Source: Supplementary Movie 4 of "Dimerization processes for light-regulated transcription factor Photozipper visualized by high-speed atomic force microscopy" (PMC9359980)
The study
The authors use high-speed atomic force microscopy (HS-AFM) to image single molecules of Photozipper, a purified recombinant protein made from a shortened, modified aureochrome-1 of the alga Vaucheria frigida. Each chain has a blue-light-sensing LOV domain joined by a linker to a DNA-binding bZIP domain. Molecules lie on mica in buffer, in the dark or under blue light.

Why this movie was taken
It is a close-up of one wild-type molecule that the authors class as a dimer, under continuous illumination, to look at its domains over time. There is no fluorescent marker: a scanning tip feels the surface, and brighter colour means greater height (height scale not given for this movie). White arrowheads, added by the authors, mark what they assign as LOV domains. Single panel, 22.5 × 22.5 nm, 45 × 45 pixels (enlarged in the file), 0.5 s per frame, played at real speed, 23 frames; no clock or scale bar is visible in the first and last frames.

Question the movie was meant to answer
What shape does an illuminated dimer have, can its domains be told apart, and how do they behave from frame to frame?

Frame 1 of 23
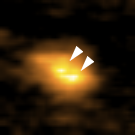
Photozipper is a light-gated transcription factor cut down to two working parts: a LOV domain that senses blue light and a bZIP domain that pairs with a partner and grips DNA. In LOV proteins generally, blue light makes the bound flavin bond to a nearby cysteine. In Photozipper, other work indicates that light then detaches a helix from the LOV core and uncovers a hydrophobic face; this stabilises dimers and raises affinity for DNA (PMC8184817). In a related diatom aureochrome, light also frees LOV from the leucine zipper, and the LOV domains dock face to face (PMC4721966). No DNA is described here, so the movie probes the illuminated dimer itself: whether its domains can be told apart, and how they move on mica.

The molecule already appears as one compact particle with two tall summits about 2.2 nm apart, joined by high ground and marked by the authors as LOV domains. Two summits so close would fit a docked LOV pair, one per chain, although a single domain could also have two bumps. A lower shoulder extends from one side; it is probably bZIP or linker, since a slim helical region should stand lower than a globular domain, but height alone cannot identify it. Tip width and half-nanometre pixels blur the boundary between domains, and one summit is drawn out along the scan line, so motion during the scan is possible. This frame cannot show when the chains paired, or that light caused it.

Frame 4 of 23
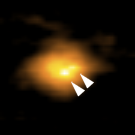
The dimer stays together as one particle while its upper surface rearranges within 1.5 s, so whatever makes the summits is mobile on this timescale. The two marked summits first merge into one peak, then smear into streaks along the scan line, and reappear about 1.5 nm apart on an axis tilted by more than 60° from the first.  The narrow shoulder has given way to broader high ground beside the summits.

Thermal motion could be rocking a docked LOV pair as a unit, or the LOV interface could open briefly while the linkers keep the domains close. In a related aureochrome the linker between bZIP and LOV is highly dynamic, and its isolated LOV domains seem to pair and unpair rapidly (PMC4721966). The whole dimer could also have turned on the mica or been nudged by the tip. The smearing fits movement faster than a frame, so the summits cannot be matched to individual chains. LOV domains are typically 3–4 nm across, so peaks this close could be overlapping domains or bumps on one. Light was constant, so this is not a switching response.

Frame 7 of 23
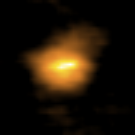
The dimer keeps fluctuating as one body, and its tall parts seem to separate and close up again within a second without the particle coming apart. One summit with a lower ridge beside it resolves into two peaks about 2.5 nm apart with a clear dip between them. Half a second later they are replaced by a single elongated crest. The separated state, with spacing close to that of the first frame, is the clearest pair so far and could be two LOV domains. However, the dip runs along the scan lines, so a single domain moving between passes could produce it. The crest's two bright spots lie on adjacent scan lines, so they too could be one domain that shifted. A LOV interface that opens and recloses is therefore possible but not shown.

A lower, broad extension now reaches several nanometres from the tall body, and low ground has stayed on that side for three frames. This is probably bZIP or linker lying flatter on the mica, but its changing outline suggests that it too is mobile or weakly attached.

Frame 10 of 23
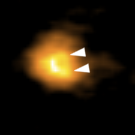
The dimer remains one particle while its tall part changes shape again, which would fit two LOV domains jostling in contact but gives no clear sign that they part. Within 1.5 s the single crest becomes two marked peaks only about 1.5 nm apart with barely a dip between them, then one peak, then a broad, tall plateau roughly 4 by 5 nm. The authors' arrowheads place two LOV domains along the plateau's edge, about 2.7 nm apart, but I see no clear dip between them: the highest ground is a bent ridge on the far side. Because that ridge crosses several scan lines, it is less likely to be one streak. Two touching domains would fit, as would one domain tilting or moving mid-scan.

The low extension has also shifted, fading from its earlier position and reappearing about a sixth of a turn away as a thin, patchy projection in the last two frames. That weakens my suggestion that it stays on one side. If it is bZIP or linker, it is probably swinging over the mica or only loosely held, although whole-dimer rotation or tip drag could do the same.

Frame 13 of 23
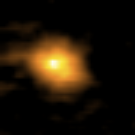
The dimer holds together through another burst of motion and then settles into an uneven pair: one tall summit with a lower shoulder about 2.6 nm away, and no dip between them. The unrest peaks first, when the upper surface breaks into offset streaks along the scan lines, as expected if the molecule shifts while being scanned. Half a second later it is compact again, and the authors mark two LOV domains about 2.5 nm apart, although I see one continuous high area with an arm. They mark none in the last frame. Its shoulder could be the second LOV domain sitting lower or tucked against the first, or simply part of the same domain.

Low material now lies mainly on the side opposite the earlier projection, in patchy bands along the scan lines. Similar faint patches appear detached from the dimer, so I was too ready to read the projection as a swinging bZIP or linker; loose material or scanning noise is equally plausible.

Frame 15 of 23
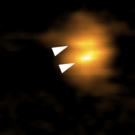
The dimer now moves bodily across the mica while keeping its tall parts together, so it is held only loosely to the surface. Its tall region shifts by about 3 nm in one frame and then jumps back past its starting point by roughly 8 nm in the next. Thermal hopping or a push from the tip could do this. Steady drift fits poorly because the direction reverses.

The uneven pair had not settled, as my last note implied: it gives way to two nearly equal peaks about 2 nm apart, then to a marked pair about 2.5 nm apart with one summit taller. That recurring spacing supports two LOV domains tethered within one particle. However, the dips now run along the scan lines, so motion between passes could have split a single domain. Lower ground flanks the final pair on both sides; it could include bZIP or linker, or be smear from the jump.

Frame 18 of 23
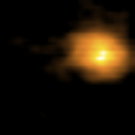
The dimer's jumping calms, and its tall parts draw together into one compact mass, which fits two tethered LOV domains pressed against each other or overlapping under the tip. The tall region still moves nearly 3 nm in each of the first two steps, but only about 1 nm in the last, so the particle may have found a firmer hold on the mica.

The marked pair closes from about 2.5 to 1.9 nm, on an axis turned by more than 50°. That axis lies oblique to the scan lines, so a slip between lines explains it less easily, although the dip is shallow. The pair then becomes a crest almost along the scan lines, and finally one roughly across them. The whole dimer has probably turned, but LOV domains swinging on their linkers could look the same. The authors mark no LOV domains in the last two frames, and I cannot separate any.

A low tail on one side appears and shrinks within half a second, followed by a broader shoulder there. This could be bZIP or linker folding in, but its identity remains open.

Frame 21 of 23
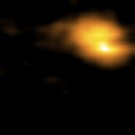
Over the last three frames the dimer's tallest summit stays within about 0.6 nm while the rest of the particle rearranges around it. This would fit a firmer hold on the mica at that spot, with one LOV domain resting while its partner or the whole body swings. The authors mark two LOV domains as summits about 1.8 nm apart, joined by high ground. Half a second later the second has shrunk to a shoulder on a single peak. It then reappears as a broad, lower dome about 2.6 nm away, on an axis turned by roughly 40°, with a notch biting in from one side. They leave this last state unmarked, though it resembles two touching domains.

The particle's outline shifts by about 1.5 nm toward the dome in that last step, leaving the summit near one edge, so the dimer as a whole is not fixed. Rotation about the tall side would look similar, and a slip between scan lines could deepen the notch. A faint projection extends several nanometres from the dome, but similar detached patches leave bZIP unidentified.

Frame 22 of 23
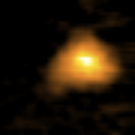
The dimer slips again, so the firmer hold I inferred in my last two notes was brief at best. In half a second its tallest summit moves about 3.7 nm, roughly at right angles to the line that joined it to the broad dome, and the whole particle shifts by about 4 nm with it. This could be thermal hopping or a push from the tip.

The dome and notch are gone, leaving one summit on a broad, roughly triangular base. The second LOV domain may be tucked against the first, hidden under the tip's width, or lying lower in the base. The authors mark none here, and I cannot separate two.

The base spreads into a low lobe about 7 nm from the summit. Unlike the earlier detached patches, it is continuous with the particle over many scan lines, so it is more likely to be protein, perhaps bZIP or linker lying flat. The surrounding surface also looks patchier, however, so a change in baseline or height scaling could exaggerate this low material.

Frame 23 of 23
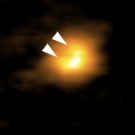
The dimer ends as it began, one compact particle with two tall parts close together. Over the last half second its summit moves a further 2 nm in nearly the same direction as the slip, ending about 5.5 nm from where it rested, so the dimer has relocated on the mica rather than rebounding. The summit also opens into a bent crest. The crest has two lobes about 1.8 nm apart with a notch between them on one side, where the authors' arrowheads mark two LOV domains. This fits a second LOV domain coming back into view beside the first, but there is hardly any dip between the lobes, so one domain shifting between passes remains possible.

The low lobe I favoured as protein has faded to a faint, patchy extension much like nearby streaks, which weakens that reading.

Across 11 s the tall parts never visibly separate into two particles, while their spacing and axis keep changing. That fits a dimer whose LOV domains stay together and are only intermittently distinguishable. bZIP is never identified, and this movie alone cannot show what light contributes.

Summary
Photozipper joins a blue-light-sensing LOV domain to a DNA-binding bZIP domain. Other work indicates that light uncovers a hydrophobic LOV face that stabilises dimers and raises DNA affinity (PMC8184817); in a related aureochrome light also frees bZIP from LOV (PMC4721966). This movie shows one illuminated particle, classed as a dimer, for 11 s. It begins with two summits about 2.2 nm apart (0 s). Its tall parts then merge and reappear repeatedly, with a clear dip at 2.5 s and a single crest at 3 s. A broad plateau appears at 4.5 s. Between 6 and 7 s the particle jumps about 3 nm across the mica, then about 8 nm back past its start, showing a second clear dip at 6.5 s. It calms by 8.5 s, and from 9 to 10 s one summit stays nearly still while the neighbouring high ground rearranges. It slips nearly 4 nm at 10.5 s, keeps going, and ends as a bent, two-lobed crest at 11 s, over 5 nm from its earlier resting place. Rocking of a docked LOV pair, brief opening of the LOV interface, whole-particle rotation, tip pushing and motion during scanning could all contribute; the movie does not separate them.

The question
The movie answers partly. The illuminated particle stays compact, with a tall core and changeable lower margins. Two tall parts can sometimes be told apart, most clearly in frames 6 and 14, which the authors leave unmarked, with weaker support from frames 1, 15 and 21. Both clear dips run along the scan lines, so a single domain shifting between passes could mimic them. Most marked pairs are joined by high ground; they lie about 1.3–2.5 nm apart where two summits can be seen. The changing axis fits two mobile LOV domains staying close together, but their identity rests on the authors' arrowheads. Brightness appears to be rescaled to the tallest point of each frame, so heights cannot be compared between frames. bZIP cannot be identified. In the companion dark movie, where Photozipper should be mostly monomeric, single particles show double peaks about as often as here, though it was scanned more slowly and is often streaked. A two-lobed outline alone therefore does not establish a dimer, and this movie does not test the effect of light.

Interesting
First, the better-resolved tall parts lie about 2–3 nm apart, less than a typical LOV width of 3–4 nm. Two LOV domains docked face to face and tilted on the mica could give this, as could features of one domain. My confidence is moderate in the spacing and low in its cause. Simulated AFM images of the LOV dimer structure, LOV-only and monomer controls, and scans in a rotated direction would help. The authors' supplement reports two-lobed dimers in various orientations at several scan rates, which argues against a pure scanning effect.

Second, from 9 to 10 s one summit stays put while its neighbour changes. One LOV domain may grip the mica while its partner or the whole body swings, an asymmetry imposed by the surface. My confidence is low. Mutations that weaken the LOV interface should increase independent movement, and a different substrate would test the surface's role.

Third, low extensions come and go, as in frames 7, 21 and 22. In a related aureochrome, light makes bZIP more dynamic when DNA is absent (PMC4721966), so a mobile bZIP could be sampling the surface, but similar detached patches make this very uncertain. Adding target DNA, deleting bZIP or attaching a bulky tag to it would test this.

